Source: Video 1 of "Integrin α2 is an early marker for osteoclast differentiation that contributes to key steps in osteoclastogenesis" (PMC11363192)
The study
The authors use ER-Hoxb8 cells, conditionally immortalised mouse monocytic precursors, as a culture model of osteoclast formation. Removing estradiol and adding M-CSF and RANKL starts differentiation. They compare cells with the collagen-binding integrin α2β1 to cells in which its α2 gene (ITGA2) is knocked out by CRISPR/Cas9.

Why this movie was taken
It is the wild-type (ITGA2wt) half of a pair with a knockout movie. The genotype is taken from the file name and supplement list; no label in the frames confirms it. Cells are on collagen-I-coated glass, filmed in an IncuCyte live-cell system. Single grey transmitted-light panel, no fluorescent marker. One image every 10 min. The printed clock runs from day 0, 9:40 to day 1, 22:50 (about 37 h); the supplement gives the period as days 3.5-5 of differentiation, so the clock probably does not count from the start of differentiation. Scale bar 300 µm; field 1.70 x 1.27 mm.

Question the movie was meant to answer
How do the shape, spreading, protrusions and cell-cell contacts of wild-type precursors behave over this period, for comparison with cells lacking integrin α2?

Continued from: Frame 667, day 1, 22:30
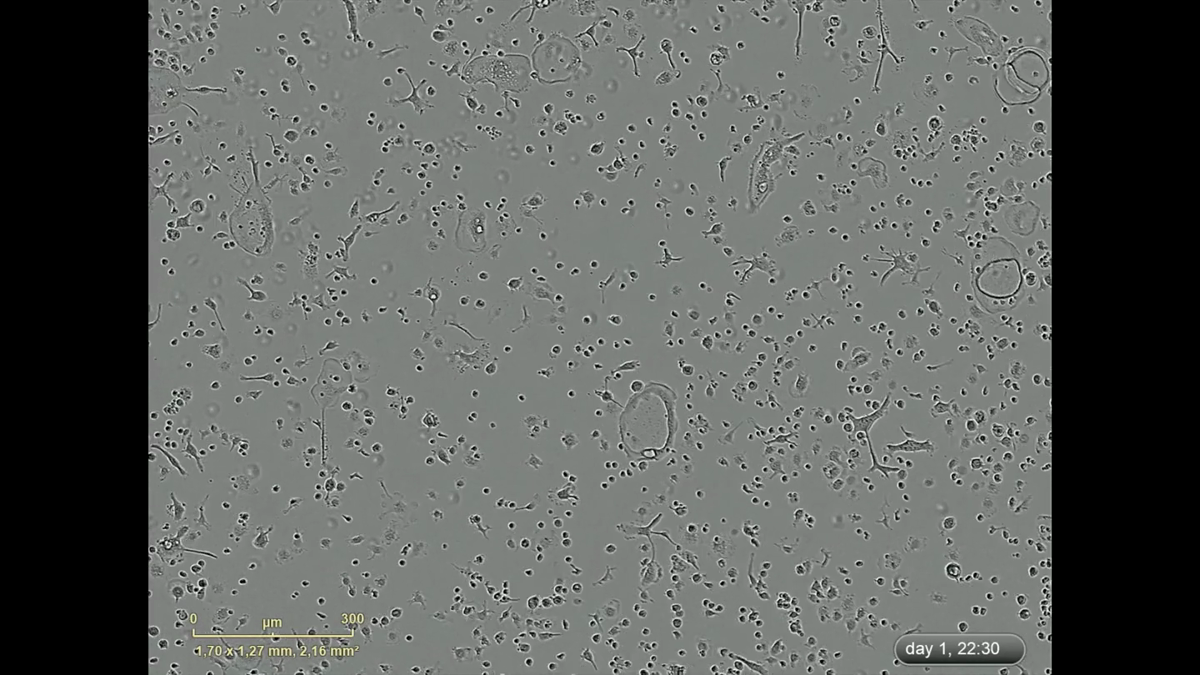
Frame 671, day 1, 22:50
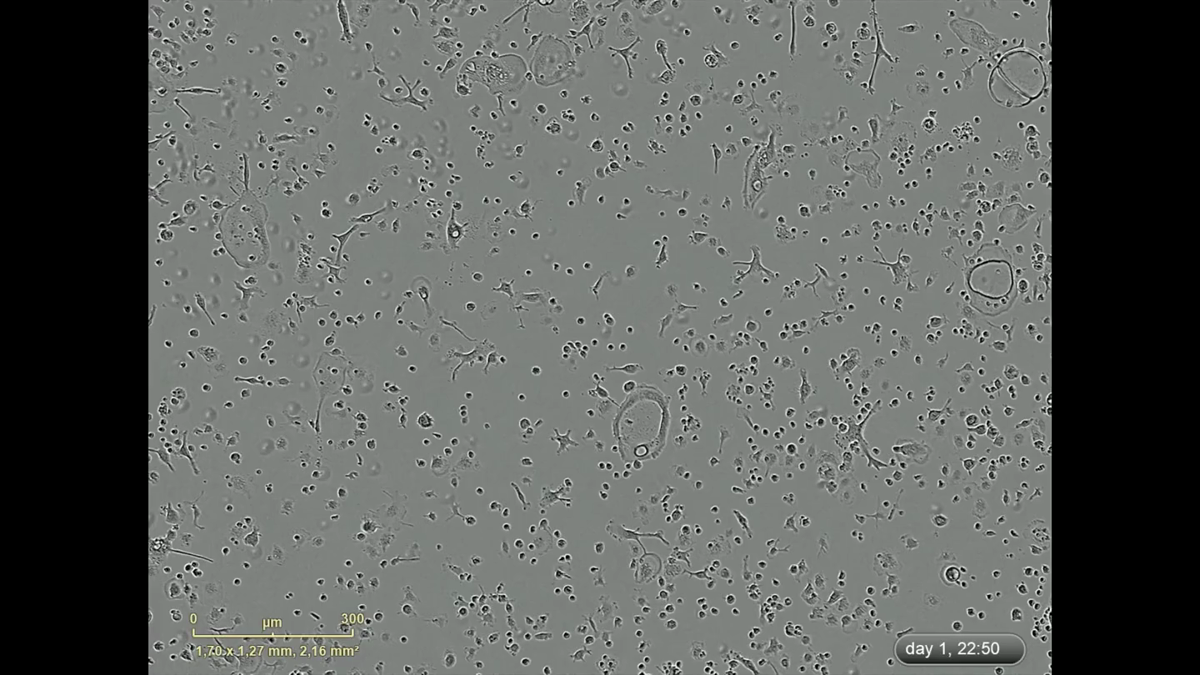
Spreading in these precursors reverses as fast as it starts. The cell with the bright inclusion has already withdrawn its new sheet, narrowing from about 75 to 30 µm by 22:50, which probably reflects actomyosin contraction after weak or short-lived adhesion. Left of centre, the fan-shaped cell's tail holds until 22:40, then its tip moves up by roughly 65 µm while the front barely advances. Rear release, rather than further stretching, therefore shortens the cell; any α2β1-collagen grip there was temporary.

In the lower right, the spindle's end comes close to its multipolar neighbour at 22:40, then the spindle shortens into a rounded body with a gap between them: another encounter without fusion.

The central cell's ringed body rounds up again, favouring a deformable vacuole. In the upper-right ringed body, a curved partition becomes nearly straight, as if two abutting vacuoles have equalised in pressure. The movie ends with broad cells among many compact ones and no resolvable fusion.

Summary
Without estradiol, ER-Hoxb8 precursors stop self-renewing and mature; M-CSF supports motility and survival, while RANKL drives the osteoclast programme. Actin extends their fronts, integrins grip the substrate and myosin probably releases the rear. At day 0, 9:40 most cells are compact, many in loose groups of distinct members, with a minority of spindles and star shapes. Between 12:30 and 12:50 one polarised cell frees its rear, which moves roughly 100 µm, although its front advances only about 50 µm from 11:00 to 13:40. Later cells steer, stretch tails and retract. Two cells stay joined by a thin strand for about eight hours (day 0, 22:00 to day 1, 5:50); it reaches about 350 µm before breaking.

Broad, smooth lamellae become more common by day 1, 2:10, and by 17:30 several flat cells exceed 100 µm, some holding large vacuole-like circles. Spreading stays reversible: a fan-shaped cell retracts to several arms and re-spreads beyond 100 µm by day 1, 2:10. Compact cells thin steadily, by about 45% over the movie. Cells meet repeatedly, without resolvable fusion.

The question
Partly. Wild-type precursors shift from mainly compact cells (day 0, 9:40) toward a mixture with large, flat cells (day 1, 17:30 and 22:50), though only a minority spread broadly. Protrusions are dynamic: fans, several arms, tails of roughly 200 µm and one longer strand, with spreading that can reverse within 30 minutes. Most contacts are brief, but a few last hours: the long strand, and a small neighbour's process on the large cell below centre (day 1, 18:20-22:50). Fusion cannot be judged because nuclei are unresolved, so large cells may be multinucleated or simply spread. The movie cannot assign any behaviour to α2β1. The knockout movie starts with far fewer compact cells (about 800 against 1,400) and stays near that number, so density would have to be matched, with quantification and replicates.

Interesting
1. Vacuole-like circles reach about 105 µm, shrink and enlarge again while their cells keep spreading (right edge, day 1, 14:20-22:20), and one partitioned body that lasted over a day is lost within ten minutes (21:30-21:40). Macropinocytic fluid could be taken up and released; in other cells with disrupted actin, a giant vacuole forms by a macropinocytosis-like process (PMC11542918). The fluctuation is clear; its identity is uncertain. Fluorescent dextran, membrane dyes and PIKfyve or macropinocytosis inhibitors would test this.

2. Migration alternates between stretching and rear release (day 0, 12:30-12:50; day 1, 21:10-22:00 and 22:40-22:50). Rear adhesion may set the pace. I am fairly sure of the cycle, not its mechanism. Imaging paxillin and α2, inhibiting myosin, or comparing collagen with fibronectin and vitronectin, in wild-type and knockout cells, would help.

3. Compact cells fall from about 1,400 to 780 in the counted field, in every part of it, while their clustering relative to chance changes little, so the looser look at the end mostly follows from thinning. Death, detachment, spreading or incorporation into large cells could each contribute. Viability dyes, nuclear labelling and mixing two colours of cells would separate these.

